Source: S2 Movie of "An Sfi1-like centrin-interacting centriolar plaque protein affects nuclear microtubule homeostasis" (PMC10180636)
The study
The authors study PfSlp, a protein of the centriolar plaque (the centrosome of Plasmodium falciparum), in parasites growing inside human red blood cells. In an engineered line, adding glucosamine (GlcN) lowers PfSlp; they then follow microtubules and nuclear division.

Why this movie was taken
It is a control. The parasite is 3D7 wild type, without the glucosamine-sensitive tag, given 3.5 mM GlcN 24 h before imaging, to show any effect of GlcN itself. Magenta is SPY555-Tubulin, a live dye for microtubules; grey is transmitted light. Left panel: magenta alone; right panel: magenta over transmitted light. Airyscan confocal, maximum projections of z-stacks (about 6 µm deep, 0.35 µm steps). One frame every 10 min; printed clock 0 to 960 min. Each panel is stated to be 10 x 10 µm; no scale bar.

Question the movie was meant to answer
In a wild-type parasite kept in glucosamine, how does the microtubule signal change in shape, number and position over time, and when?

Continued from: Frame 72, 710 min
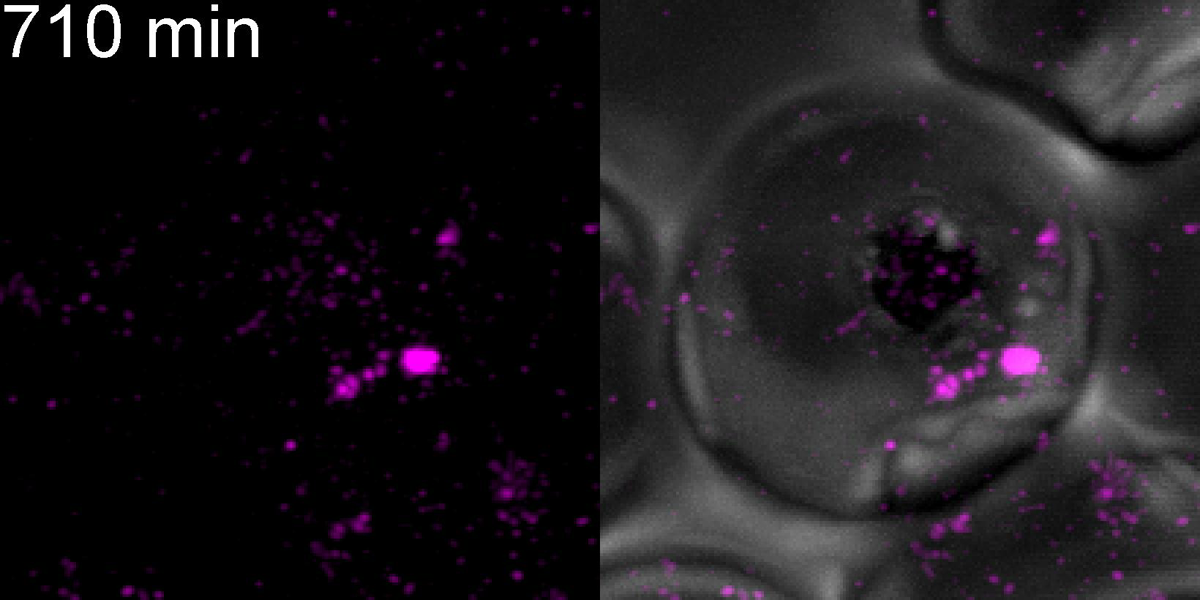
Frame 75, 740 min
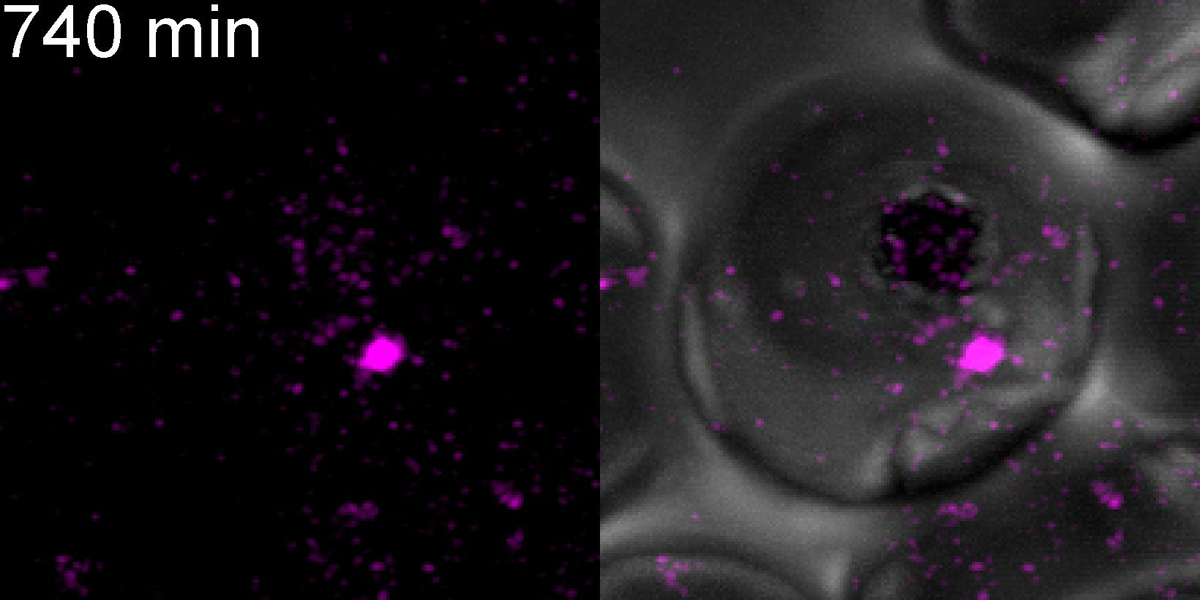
The parasite is now holding one nucleus in mitosis, most likely the lagging sister in its own second division. SPY555-Tubulin labels the same dense spindle in every frame from 710 to 740 min, about 0.6 µm across, while it drifts by up to half a micrometre between frames without splitting. This persistence is what a true compact spindle should show, since a pole left by an elongated one should regrow a looser hemispindle.

The other arrays are short-lived. The neighbouring cluster gathers into a ragged body at 720 min and is all but lost by 730 min, just as a looser cluster brightens at the leading daughter's old site near the host-cell edge; that one fades by 740 min. These may be unstable hemispindles in the leading nucleus's two daughters, lying about 3 µm apart, although focus changes could hide either. Three nuclei out of step fit best but remain unproven. Glucosamine has not prevented another compact spindle from forming.

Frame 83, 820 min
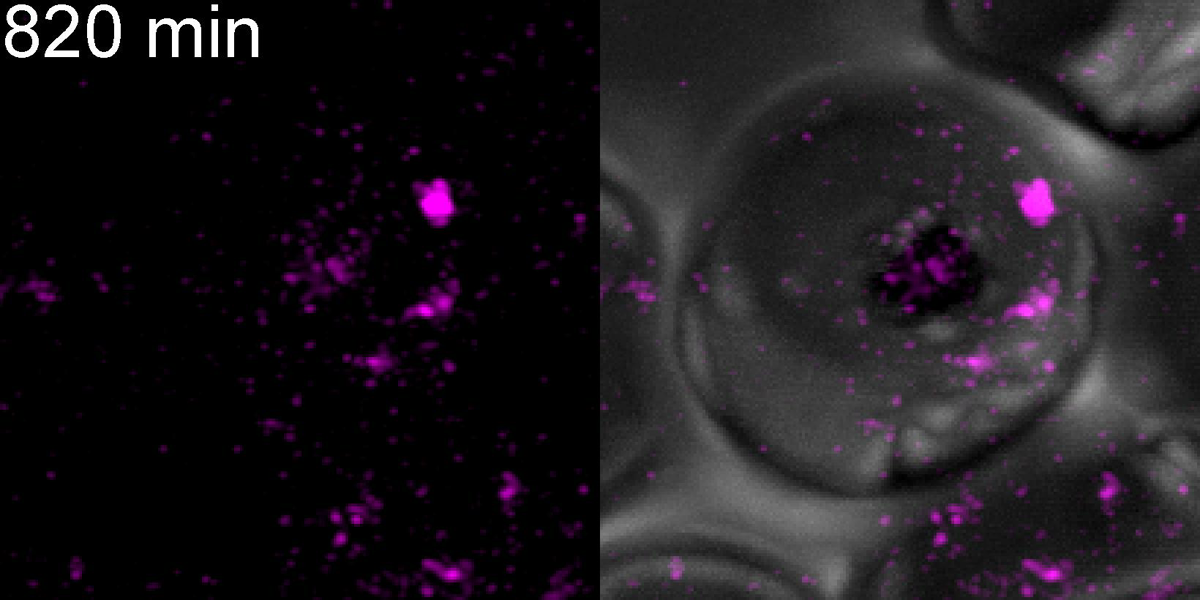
The parasite has probably carried its lagging sister nucleus through a second division while another nucleus starts its next mitosis. SPY555-Tubulin labels the sister's compact spindle, unsplit, until 770 min, at least an hour after 710 min. By 780 min it is an oblique bar, and by 790 min two bodies lie about 1.4 µm apart along much the same axis. At 800 min a straight, beaded trail about 2 µm long joins two ends that have moved further apart. This fits a spindle that elongates within 10 to 30 min after a slow assembly and hold, as before, leaving a thin microtubule bridge. By 820 min weak arrays remain near both ends, probably new hemispindles. An array regrown by the neighbouring nucleus seen around 720 min could still contribute to the brighter body at 790 min, but the bridge makes one elongating spindle likelier.

Near the host-cell edge, a small focus recurs from 750 min, sharpens at 790 min and is a dense body about 0.6 µm across by 810 min, still there at 820 min. It is probably a daughter of the leading nucleus building a spindle. About four nuclei would fit, but DNA is unlabelled. Glucosamine has not stopped repeated, asynchronous spindle cycles.

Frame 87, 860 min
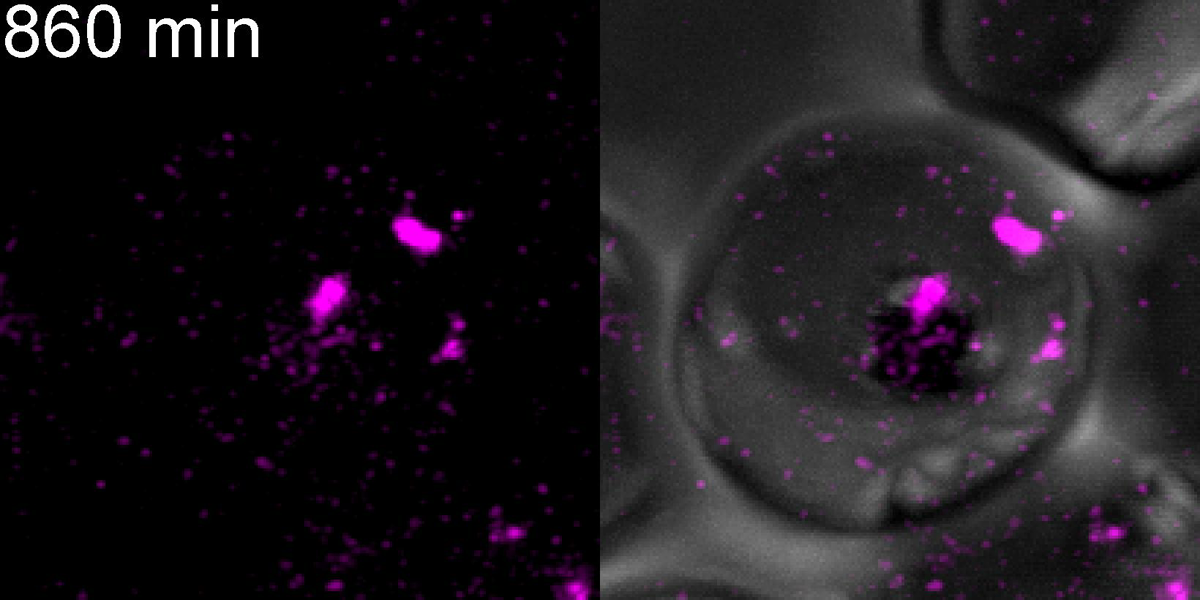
The parasite now probably has two nuclei in mitosis at once, at different stages. Near the host-cell edge, SPY555-Tubulin labels the same dense spindle in every frame through 850 min, so it has held for at least 40 min. At 860 min it is a bent, two-lobed bar about 0.9 µm long. That may be the start of elongation, although it also looked briefly two-lobed at 830 min, and its poles have not separated.

A second nucleus has probably just condensed its array into a spindle. A small focus over the hemozoin at 840 and 850 min is followed at 860 min by a bright, elongated body at the pigment's edge. The whole host cell also shifts between these frames, so a refocus may have revealed it; persistence will tell.

The two weak arrays left at 820 min diverge: one survives as a small focus, probably a hemispindle, while the other fades into background. About four nuclei remains the best guess, and glucosamine has still not stopped spindle assembly.

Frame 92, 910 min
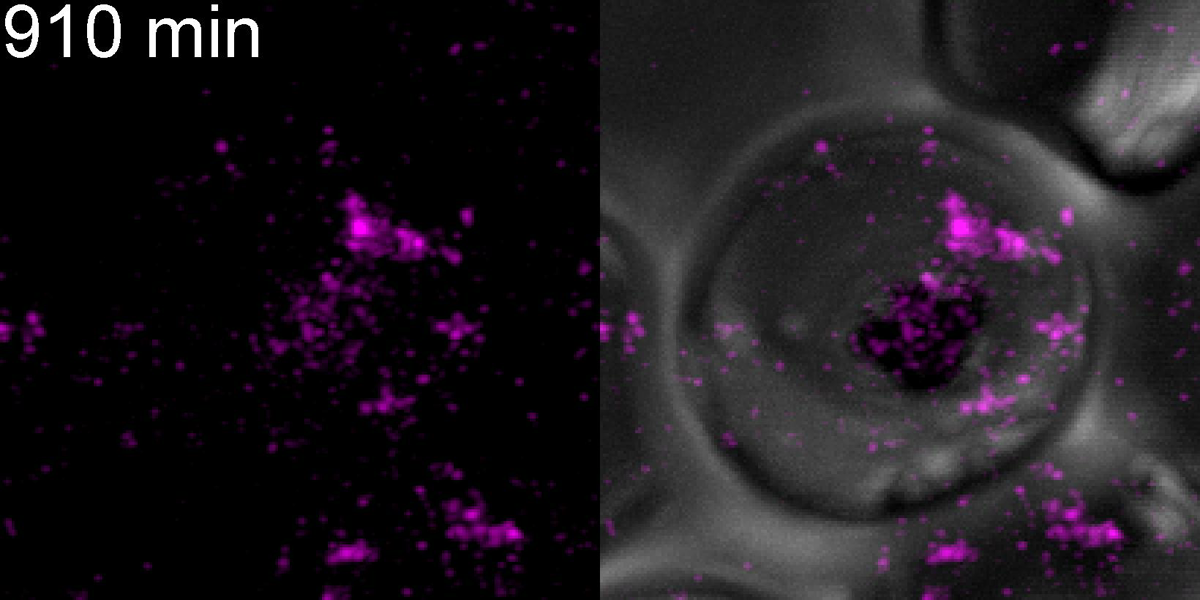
The parasite has probably just released its longest-held spindle of this later phase into elongation, near the host-cell edge. SPY555-Tubulin labels one dense body there until 900 min, at least 90 min after 810 min. By 910 min it has become a ragged array spanning almost 2 µm, brightest at one end. This again fits a long hold followed by elongation and depolymerization within ten minutes, though two poles are not yet distinct. The bent shape at 860 min was therefore not the start of separation.

The second spindle proposed at 860 min is less steady. A focus lies over the hemozoin in every frame through 900 min, but it is smaller and dimmer at 870 and 880 min, compact and bright at 890 min, broken up at 900 min and only scattered signal at 910 min. It may be a real spindle dimmed by moving pigment and released at about the same time as its neighbour, or an unstable hemispindle; the pigment hides the difference.

The array thought lost at 860 min recurs from 870 min, about 1.7 µm from its weak partner at 910 min, supporting two daughter hemispindles. Glucosamine has not blocked these repeated cycles.

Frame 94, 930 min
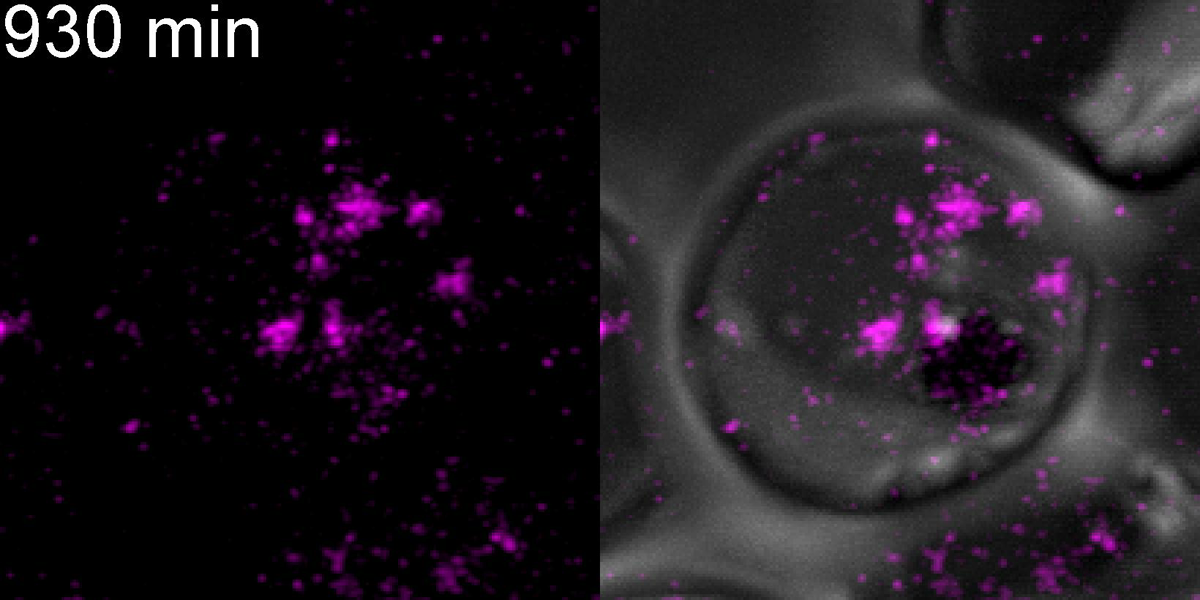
The parasite has probably completed the mitosis released at 910 min, separating that nucleus's spindle poles near the host-cell edge. SPY555-Tubulin resolves the ragged array into two bodies just over 1 µm apart by 920 min, and both remain at 930 min. They are unequal: one is first dense and then loosens into a wide ragged cluster with small satellites, while the other stays compact. This fits two daughter arrays regrowing at different rates, probably as hemispindles.

Two more arrays appear at 930 min, about 0.9 µm apart. The hemozoin has moved roughly 1 µm, and both lie within its former area, so at least one was probably masked before, as suspected at 910 min. New assembly, or a recent division of one nucleus, is also possible.

Of the weak pair, one brightens and compacts; the other is lost as the pigment approaches it. With five clear arrays, five or six nuclei now seem likelier than four, though DNA is unlabelled. Glucosamine has still not stopped nuclear multiplication.

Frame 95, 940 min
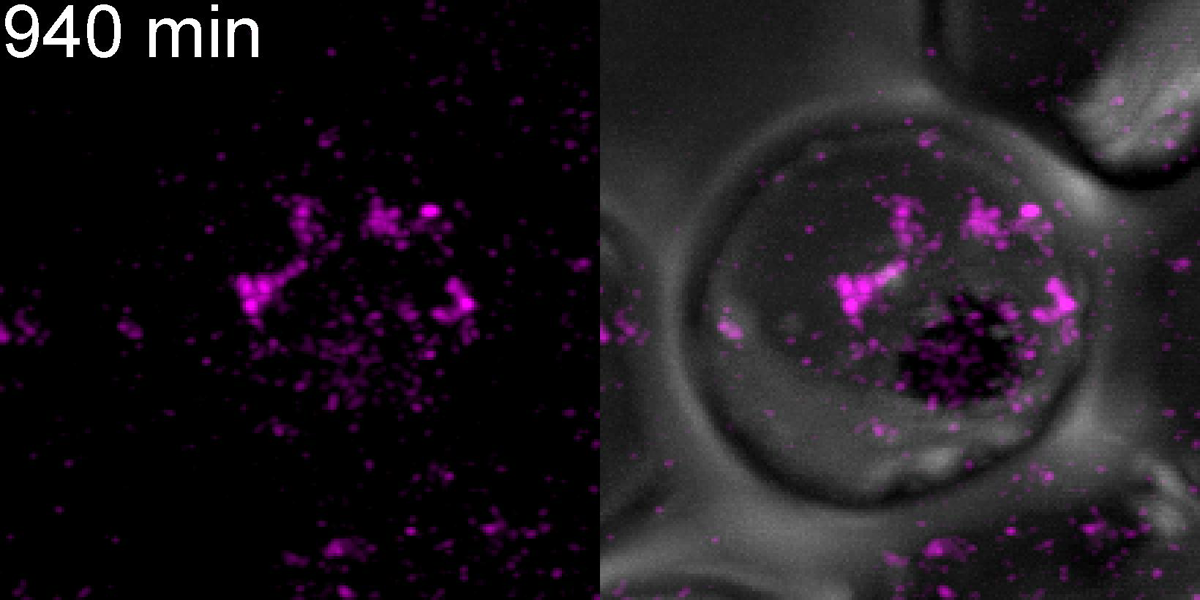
The parasite is remodelling nearly all its microtubule arrays at once, and most now look like hemispindles rather than compact spindles. Where SPY555-Tubulin showed two arrays 0.9 µm apart beside the hemozoin, there is now one three-lobed body with a tail, about 1.2 µm long in all and 0.8 µm from the nearer former site. This probably shows microtubules fanning from one centriolar plaque, with the second array masked or dissolved. The two bodies could instead have been parts of one array that has turned, or this could be an elongating spindle; the next frame may tell.

The pair separated at 920 min stays distinct, supporting completed mitosis: one array remains ragged, the other shrinks to a bright focus with a faint tail. A beaded strand replaces the ragged array's satellites, so these may belong to another nucleus. The array near the opposite side of the pigment opens into a bent shape.

Five groups remain, but not the same five, so five or six nuclei stays tentative. Glucosamine has not blocked array turnover.

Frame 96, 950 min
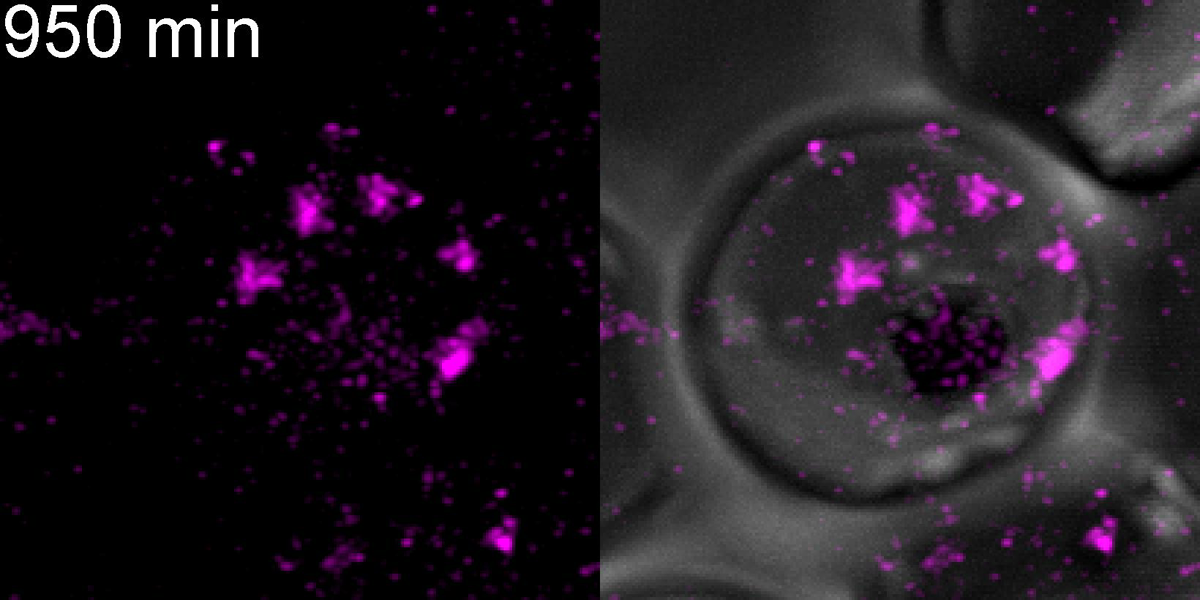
The parasite now carries at least five well-separated microtubule arrays around its hemozoin, supporting five or six nuclei. The beaded strand of 940 min has become a solid, ragged cluster, so it probably belongs to its own nucleus; it could even be one of the two bodies that separated at 920 min, displaced by less than 1 µm. The three-lobed array has lost most of its tail without gaining a second pole, which argues against the elongating spindle considered then and favours a hemispindle whose longer microtubules shortened.

The largest change is near the parasite's edge beside the pigment. SPY555-Tubulin no longer shows the bent array in place; instead a small compact body and a much brighter bar, about 1.2 µm long, lie some 1.6 µm apart on either side of its old site. This could be spindle elongation with unequal regrowth. Equally, the two weak arrays seen here until 920 min, 1.3 µm apart then, may both be visible again, having overlapped in projection or been partly hidden by the pigment in between. Frames ten minutes apart cannot follow each array with certainty.

Glucosamine has still not stopped array assembly or turnover.

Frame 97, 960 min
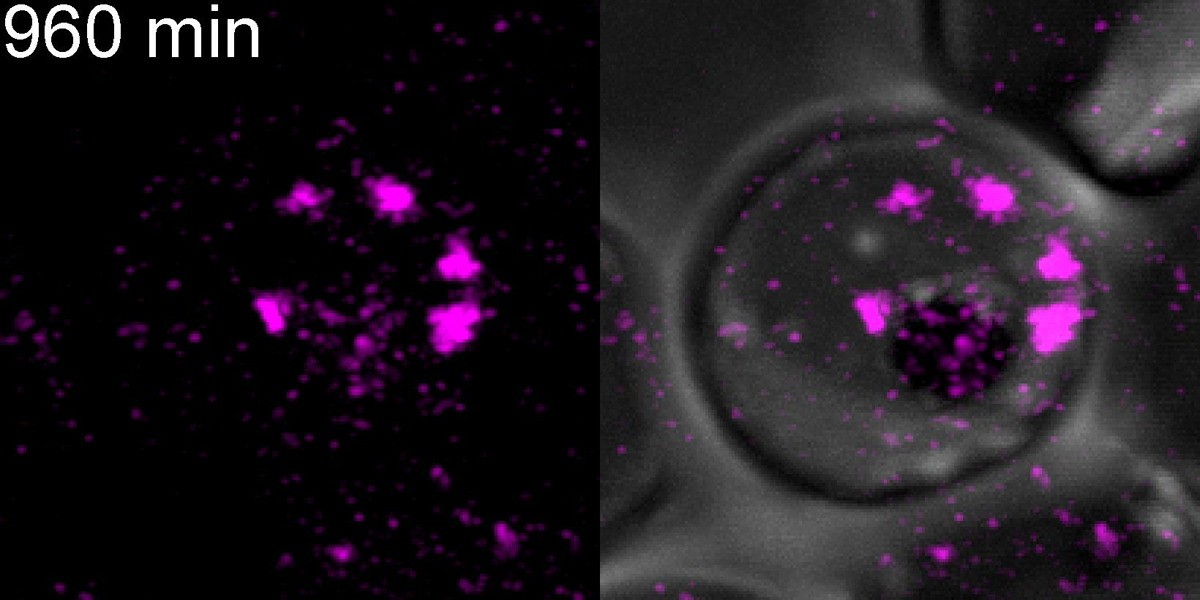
The parasite ends the movie still in schizogony, with several nuclei probably packing their hemispindles toward compact spindles. Each of the five arrays from 950 min has a plausible successor within about 0.7 µm. SPY555-Tubulin brightens and fills in four of them into dense bodies roughly 0.7 to 0.9 µm across, while the fifth becomes smaller. Patches outside the host cell fade in the same interval, so a general gain in signal is unlikely, but with no later frame their persistence cannot be tested.

The two arrays near the parasite's edge now lie about 1 µm apart, closer than at 950 min, and both are bright. This weakens the spindle elongation considered then and favours separate neighbouring nuclei.

No segmentation into merozoites is visible. Over 16 h, this wild-type parasite went from no lasting array to at least five, through repeated, asynchronous cycles. Glucosamine alone therefore did not block spindle assembly or, by inference, nuclear division; one cell cannot exclude subtler delays.

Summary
*P. falciparum* multiplies by dividing nuclei repeatedly inside one cytoplasm. Centriolar plaques organise microtubules within each intact nucleus, known from other work to alternate between a fanned hemispindle and a compact spindle. This parasite shows no lasting array at first. A compact body appears at 140 min, after weaker foci at the same site, but disperses; from 170 to 180 min a remodelling array, probably the first hemispindle, persists and lengthens to about 3 µm by 290 to 300 min. It then dwindles, and a dense spindle about 0.6 to 0.7 µm across holds from 320 to 450 min. A bar at 480 min, an elongated bundle at 500 min and separated signals at 510 min lead to two arrays about 3.4 µm apart at 530 min, probably one per daughter nucleus. The cycle then repeats out of step: compact spindles follow at 610 to 670, 710 to 770 and 810 to 900 min, each then elongating or breaking up; the second of these leaves a beaded bridge about 2 µm long at 800 min. Five arrays surround the hemozoin at 960 min, without visible segmentation into merozoites.

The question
The movie answers this partly. Shape and position are clear for the first cycle: a long beaded array (270 to 300 min), a compact body (320 to 450 min), an elongated bundle (480 to 500 min), then two distant arrays (520 to 530 min). Number rises from none lasting to one, two and at least five (930 to 960 min), dispersed around the pigment. Intermediate counts are uncertain because arrays fade, move or may be masked by pigment, and array number need not equal nuclear number without a DNA marker. Glucosamine did not prevent repeated microtubule remodelling or, by inference, nuclear division. An untreated parasite of the engineered line, in another movie of the study, runs the same sequence, with a first compact spindle of about 150 min and second ones of about 70 min, against about 130 and 60 min or more here. The first spindle is therefore not obviously prolonged. That parasite reached five or six arrays sooner after its first spindle formed, about 7 h against about 10 h, but one cell of each line cannot separate a subtle delay from ordinary variation.

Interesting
1. Compact spindles hold for roughly 60 to 130 min, longest in the first division as reported elsewhere (PMC8473725), yet elongate or disassemble within about 10 to 30 min. In other work the compact stage begins with DNA replication (PMC10470535), so completion of replication or kinetochore attachment could release it. I am fairly sure of the timing contrast, not its cause. Faster imaging with replication and kinetochore markers would test it.

2. The first persistent array reaches about 3 µm, whereas later arrays mostly look shorter. Later nuclei may be smaller, or share a limited tubulin pool. Confidence is moderate, because projections hide depth and elongating spindles confuse the comparison. Three-dimensional measurements with a nuclear envelope marker and altered tubulin supply could separate these.

3. The hemozoin changes from a ragged, off-centre mass to a rounder, more central one by 630 min, and speckled signal over it is stronger from about 590 min. The digestive vacuole may be consolidating as nuclei disperse around it. The shape change is clear; the signal is probably pigment optics or dye trapping, and since the untreated parasite also gains it late, glucosamine is unlikely to be the cause. Real arrays can hide within it, as around 860 to 900 min. Dye-free parasites and a vacuole membrane marker would test both.

